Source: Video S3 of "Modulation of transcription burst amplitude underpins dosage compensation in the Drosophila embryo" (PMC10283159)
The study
The authors film nascent transcription of four X-linked genes in living male and female Drosophila embryos and infer transcriptional bursting parameters in single nuclei, to ask how output differs between the sexes and across each expression domain.

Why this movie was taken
It is the representative movie for gt in one sex. The embryo carries one copy of gt with 24 MS2 loops in its 3' UTR; maternally supplied MCP-GFP (green) binds the loops in nascent RNA, so a bright spot in a nucleus marks an active transcription site, brighter with more transcribing polymerase. His-RFP (magenta) labels nuclei. Single panel: maximum intensity projection of a lateral view during nuclear cycle 14, 40x objective, 50 z-planes 0.7 µm apart, about 25 s per frame. The clock runs from 0 to about 46 min. Scale bar 20 µm. The paper analyses the anterior gt domain.

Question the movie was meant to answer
When and in which nuclei is gt transcribed during nuclear cycle 14, and how does the signal change over time?

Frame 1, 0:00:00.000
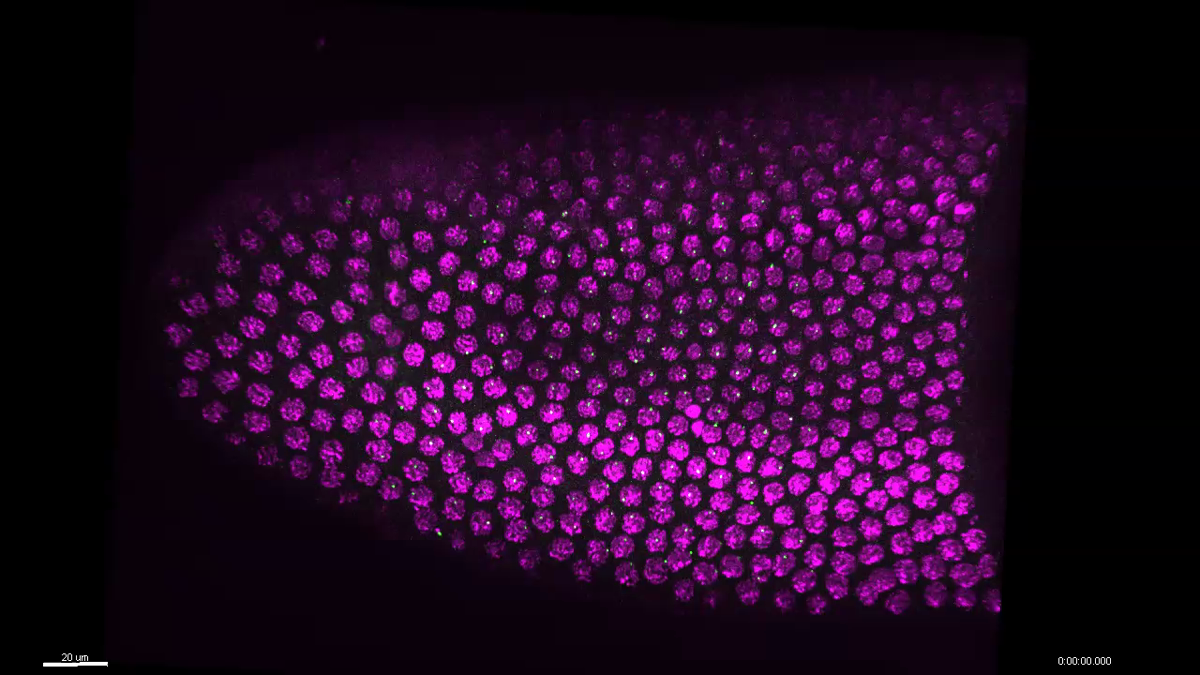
The Drosophila blastoderm is still a syncytium or only beginning to cellularize. Its nuclei lie in one layer beneath the surface and share a cytoplasm patterned by maternal gradients. From other work, Bicoid helps activate the gap gene giant (gt) anteriorly, while other gap proteins, such as Krüppel, limit its domains. Gt is itself a repressor that helps position the segmentation stripes. Because gt is X-linked, males have one copy and females two; the experiment asks whether bursting from each copy differs between the sexes. With a single tagged allele, each MCP-GFP spot reports polymerases now carrying MS2-tagged nascent RNA, not accumulated mRNA or protein.

gt is already active at time zero. Small spots mark many nuclei in a broad anterior band, while the anterior tip and the most posterior nuclei in view are largely silent. Neighbours within the band differ in brightness, and some lack a spot, as expected of bursting. Active nuclei show a single spot, as one tagged allele predicts; a few spots look elongated or two-lobed, possibly sister chromatids lying side by side.

His-RFP shows intact, rounded nuclei with grainy chromatin, so most are in interphase or perhaps early prophase. They sit roughly 9 µm apart, sparse for cycle 14, so this may be late cycle 13, with a division still to come.

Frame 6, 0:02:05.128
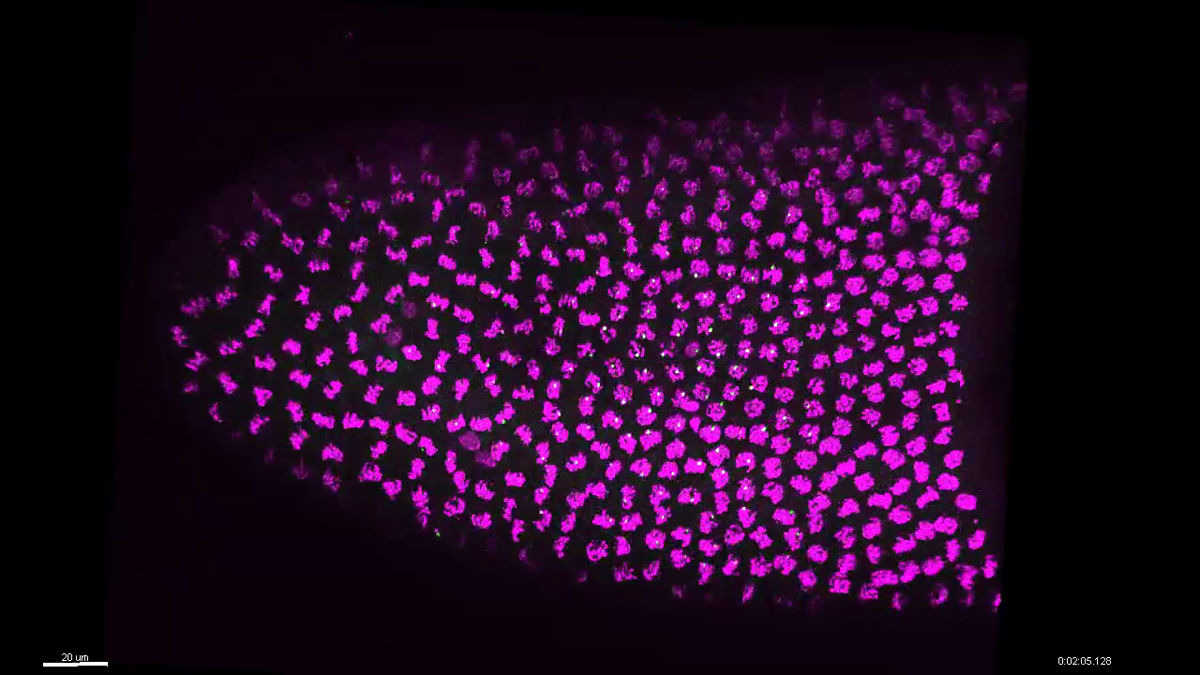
The embryo is entering mitosis 13, confirming that the movie began in late cycle 13. His-RFP shows chromatin condensing from grainy, round nuclei into compact clumps and bars, probably prometaphase to metaphase chromosomes; no separated anaphase sets are clear yet. Condensation starts near the anterior tip within a minute and spreads inward. Nuclei at the posterior side of the view condense soon afterward, leaving a central group lagging. In other work, Cdk1 activity coordinates such mitotic waves through the shared cytoplasm. A few dim, round nuclei do not condense, probably yolk nuclei below the layer.

gt transcription shuts down along the same gradient. Anterior nuclei lose MCP-GFP spots as they condense, while the lagging nuclei keep theirs, some brighter than before, perhaps because condensation draws sister loci together. Mitosis probably blocks new initiation and clears engaged polymerases. The narrowed band of spots therefore reflects cell-cycle timing, not a new gt expression boundary.

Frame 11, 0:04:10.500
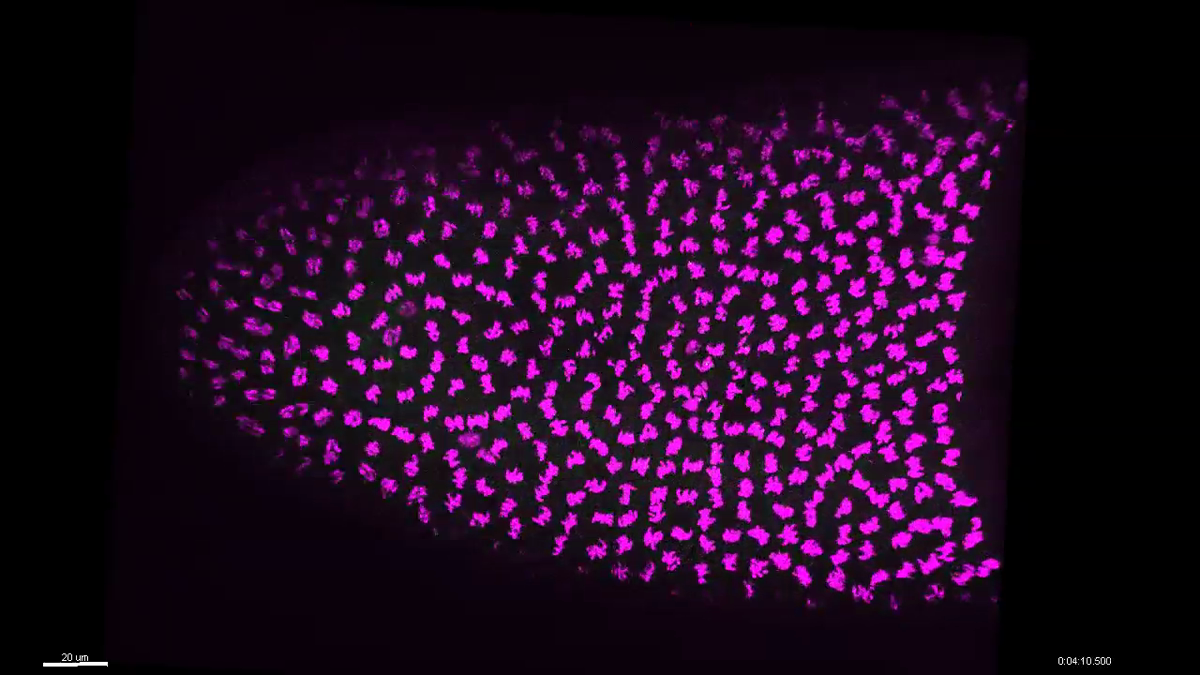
The syncytium moves from metaphase into anaphase at its anterior tip, while gt transcription falls silent across the view. The lagging central nuclei finish condensing over about a minute, and their MCP-GFP spots fade with condensation, the more posterior ones last. About 110 bright spots at 2:05 fall to about 20 at 3:20 and only a handful at 3:45 and 4:10. Because the MS2 loops sit in the 3' UTR of a short gene, polymerases could finish and release their RNA within about a minute of initiation stopping, so run-off and forced ejection cannot be told apart here.

His-RFP then shows paired, parallel chromatid sets, first at the tip near 3:45 and in several more anterior rows by 4:10. Most other nuclei still hold compact metaphase-like plates. Anaphase thus starts at the same end as condensation, probably as APC/C activation triggers cohesin cleavage and cyclin B destruction locally. The dim, round presumptive yolk nuclei remain uncondensed, consistent with their having left the mitotic cycle.

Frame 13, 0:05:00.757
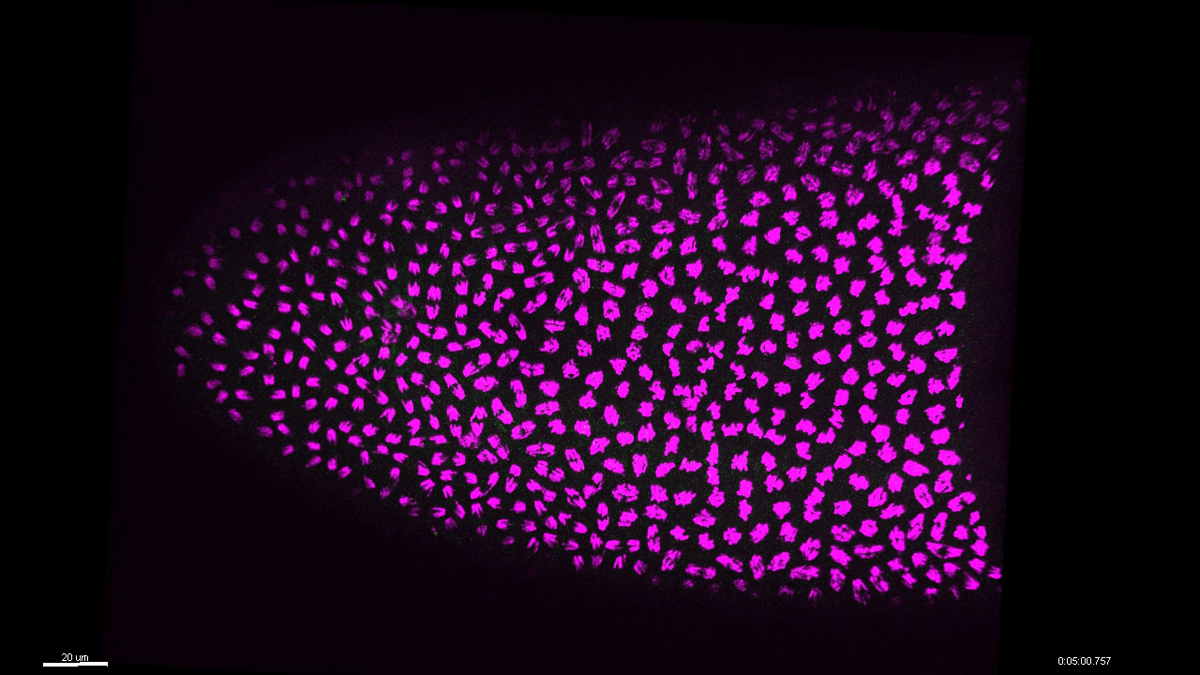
Anaphase sweeps through the anterior half of the syncytium. Split chromatid sets, confined to the first rows near the tip, reach roughly mid-view within 50 s, so the front advances about 2 µm/s. Behind it the sets are well separated, many wedge-shaped with trailing arms, as expected when kinetochore microtubules pull centromeres poleward. At the front, sisters have only just parted, while most central nuclei remain in metaphase-like clumps. Nuclei along the embryo's flanks and at the posterior corner of the view have also begun splitting. Anaphase therefore repeats the order of condensation, with the central group last, suggesting that each nucleus spends a similar time in mitosis and inherits its timing from the earlier Cdk1 wave.

The sets become the daughter nuclei of cycle 14, roughly doubling nuclear density anteriorly. No MCP-GFP spots return, even on the most advanced sets, so gt remains silent through anaphase. The dim presumptive yolk nuclei still do not divide.

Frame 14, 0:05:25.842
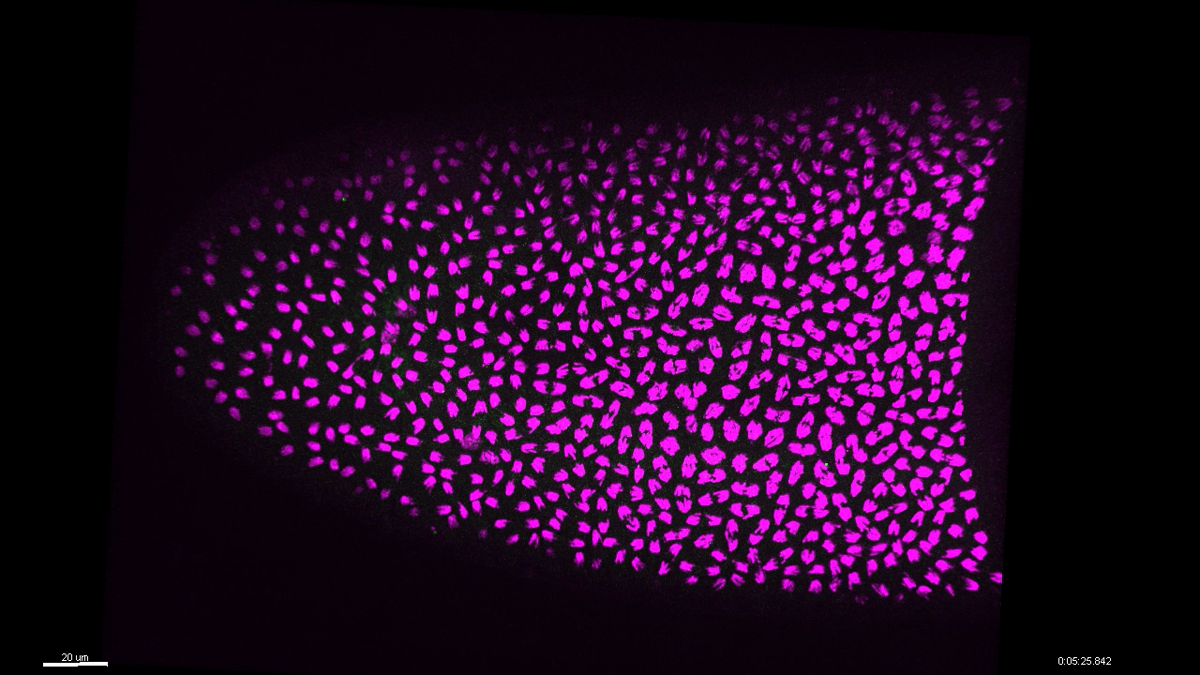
Nearly every remaining nucleus in the syncytium splits its chromosomes within this 25 s, so anaphase now spans the view. Central nuclei that were compact clumps become hollow ovals, their sister sets parting in the middle while chromosome arms still bridge the edges, as expected when centromeres lead and arms trail. A few central nuclei, and some along one side of the posterior edge, remain clumped. Nuclei on the flanks and along the rest of the posterior edge are further along, so fronts converge on the late central group. The earlier 2 µm/s therefore does not hold across the whole view: the rest splits faster, probably because cyclin B falls in these nuclei almost together rather than by slow relay.

Toward the anterior tip, sister sets hardly move apart further, but become shorter and more compact as arms are drawn in, suggesting late anaphase nearing telophase. Nuclei have not yet visibly re-expanded. gt stays silent; a few isolated MCP-GFP specks appear, but they do not form a domain and may be protein aggregates.

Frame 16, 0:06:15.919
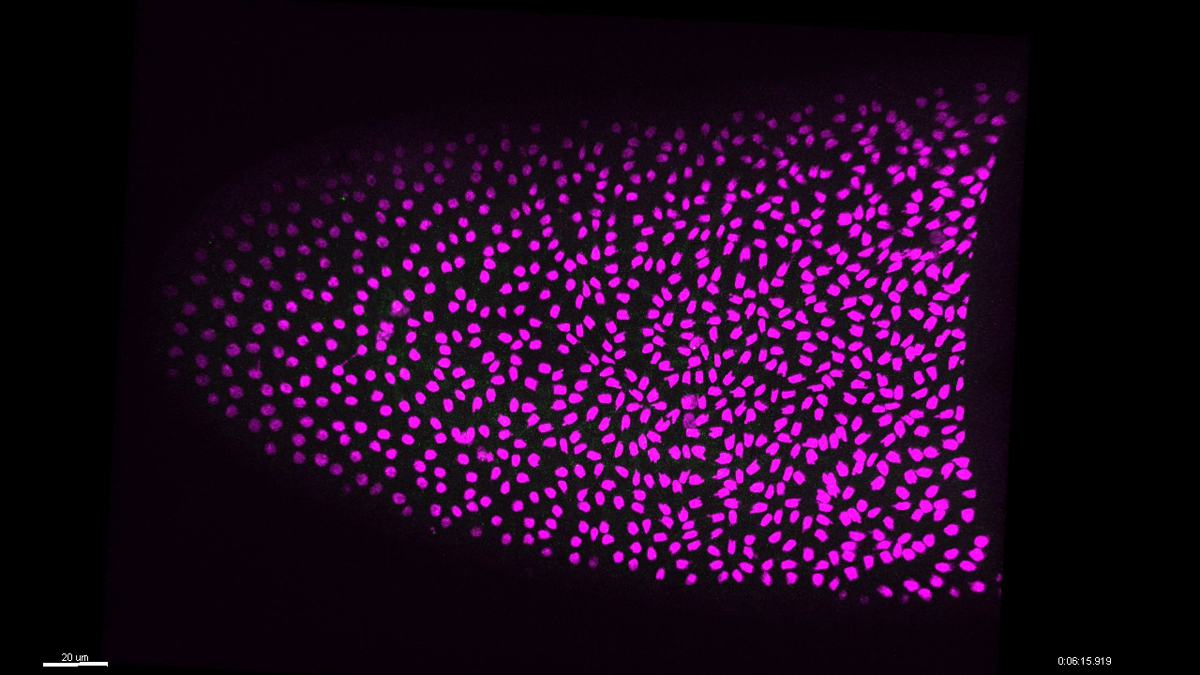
The syncytium completes chromosome separation in mitosis 13 and begins telophase, again from the anterior tip. By 5:50 nearly all the late central nuclei have split into distinct sister sets, and by 6:15 most of these have shortened into compact wedges with their trailing arms largely drawn in. This supports the near-synchronous anaphase inferred earlier.

At the tip, about 2.5 min after anaphase began there, daughter nuclei become round, slightly larger and dimmer in His-RFP. Their chromatin is probably decondensing as falling Cdk1 activity lets phosphatases act and the nuclear envelope reform, although no envelope marker shows this directly. The gradient from round anterior nuclei to angular posterior ones means anterior daughters enter cycle 14 first.

gt remains silent even in these rounded nuclei, so transcription has not yet restarted, perhaps awaiting nuclear import of activators and polymerase recruitment. A few isolated MCP-GFP specks persist in place, strengthening the aggregate interpretation.

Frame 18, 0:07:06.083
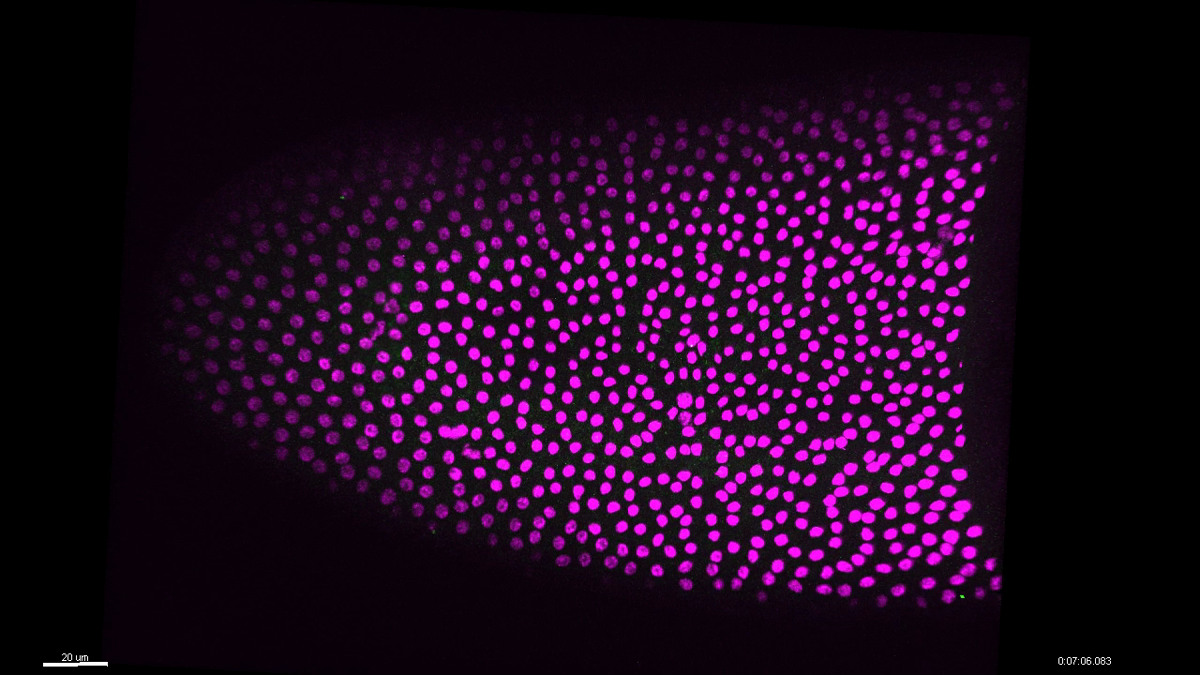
The syncytium finishes telophase across nearly the whole view as daughter nuclei begin rebuilding interphase architecture. Central and posterior chromatid sets, still wedge-shaped with trailing arms at 6:15, shorten by 6:40 and are mostly smooth ovals by 7:06, about 1.5 min after they split. Nuclei near the anterior tip are further along: they are larger and dimmer in His-RFP, with grainy texture, as expected when chromatin decondenses and spreads through a swelling nucleus. The flanks look similar, although dimming there partly reflects the embryo's curvature. Probably Cdk1 inactivation and renewed nuclear import drive the swelling, so the original mitotic timing gradient persists as a decondensation gradient.

Sisters also become harder to pair by eye as spacing evens out, probably because centrosomal microtubule arrays push neighbouring nuclei apart.

gt is still silent, even in the most decondensed anterior nuclei: only isolated MCP-GFP specks appear, with no domain. Visible decondensation therefore precedes detectable gt transcription, which requires reinitiation and elongation to the 3' loops.

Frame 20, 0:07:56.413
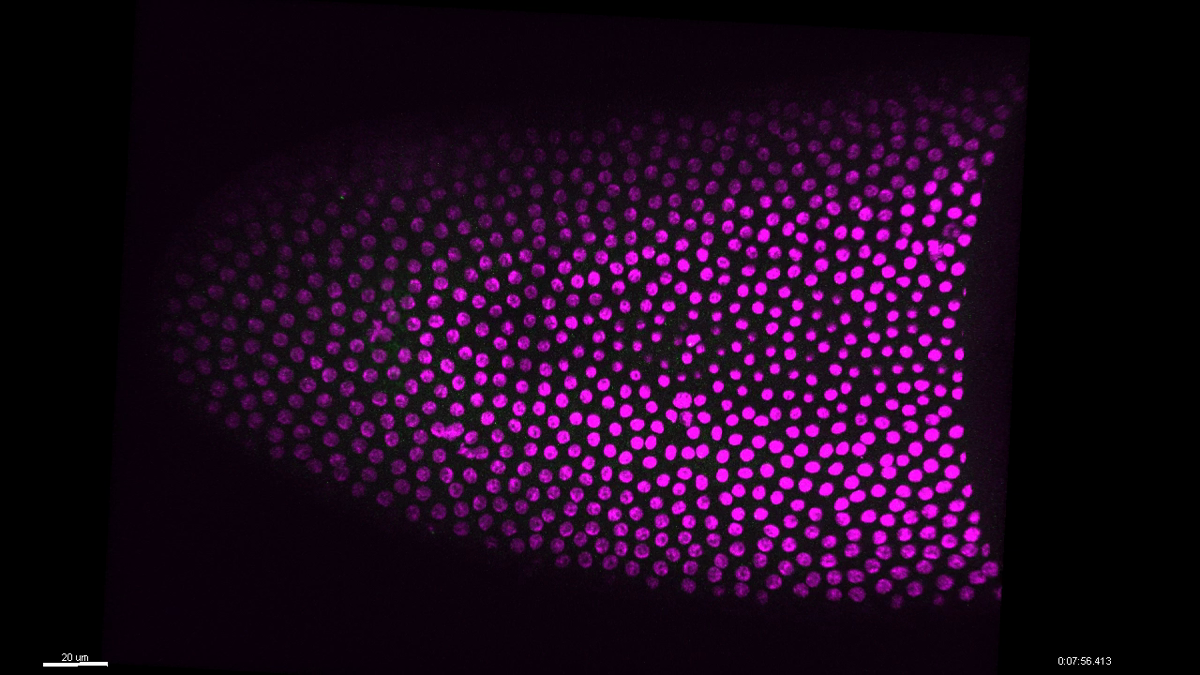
The daughter nuclei enter early interphase of cycle 14 across most of the syncytium. Over 50 s the smooth ovals of the central and posterior regions round up and swell, while the grainy, dimmer His-RFP texture spreads from the anterior tip to about mid-view and inward from both flanks. Decondensation thus follows the same order as mitosis, probably as the rebuilt nuclei import protein and their chromatin expands.

The nuclei also settle into a more even array about 7 µm apart, close to the spacing expected when one division doubles the 9 µm cycle 13 layer. Opposing astral microtubules probably drive this spacing.

Along the middle of the posterior half, many nuclei instead look smaller and dimmer. They are nearest the objective, so they have probably shifted partly out of the imaged volume; I would not read this as delayed swelling or nuclear loss.

gt remains silent: no domain of MCP-GFP spots has returned, even in the grainy anterior nuclei.

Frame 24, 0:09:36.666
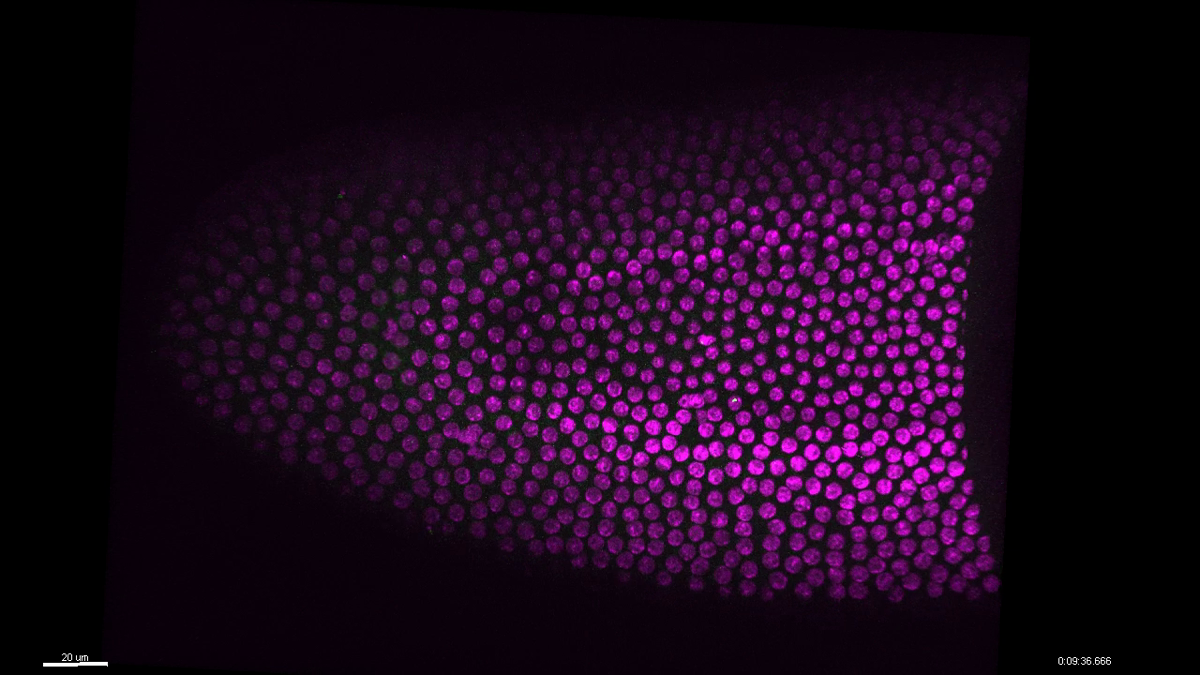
The nuclei of cycle 14 finish most of their visible post-mitotic decondensation across the syncytium. Posterior and central nuclei, smooth and dense in His-RFP at 7:56, become grainy and dimmer over 100 s and swell by roughly 10–20%, so the anterior lead has nearly closed. Nuclear import probably expands the nuclei, diluting histone signal as chromatin loosens. One posterior strip stays brighter, but it was already brighter before mitosis, so this probably reflects how it is imaged rather than delayed decondensation.

The small, dim nuclei along the middle of the posterior half regain near-normal size by 9:36, supporting partial loss from the imaged volume rather than nuclear elimination.

gt still shows no domain. One bright MCP-GFP spot appears at a central-posterior nucleus, with perhaps a few faint specks anteriorly; these could be first transcription events or aggregates. Anterior nuclei have been rounded for over 3 min, whereas polymerase should cross this short gene in about a minute, so renewed initiation, not elongation, probably limits the restart.

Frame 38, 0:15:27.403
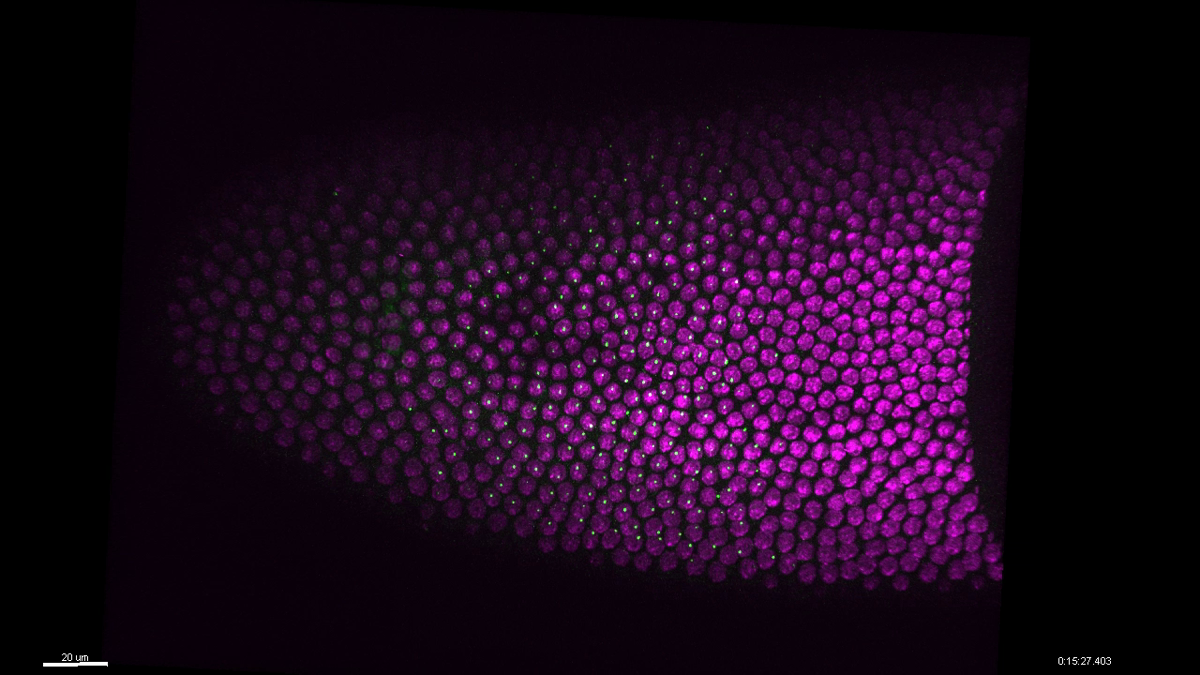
The embryo restarts gt transcription in cycle 14, and the anterior domain returns within about four minutes. The first few MCP-GFP spots appear at 10:51, some five and a half minutes after most of these nuclei split. About 30 are lit at 11:16, 70 at 11:41 and 130 at 12:32. The first nuclei lie in the anterior and middle parts of the future band; its posterior part joins from about 12:10, and by 14:37 some 220 spots fill a broad band starting well behind the anterior tip. Many also brighten as polymerases probably accumulate on the gene.

Onset partly follows the order of mitotic exit, but the earlier-exiting tip stays silent, so exit permits transcription while position determines which nuclei use it. Bicoid probably activates gt here; terminal-system repressors could silence the tip and Krüppel the posterior nuclei. Neighbours still vary, and most active nuclei show one spot, consistent with a single tagged allele and bursting.

His-RFP nuclei stay about 5 µm across at an unchanged spacing of about 6.6 µm, so the fast post-mitotic growth is over before gt is fully on. The lone central-posterior spot at 9:36 soon vanished, so it did not mark domain onset.

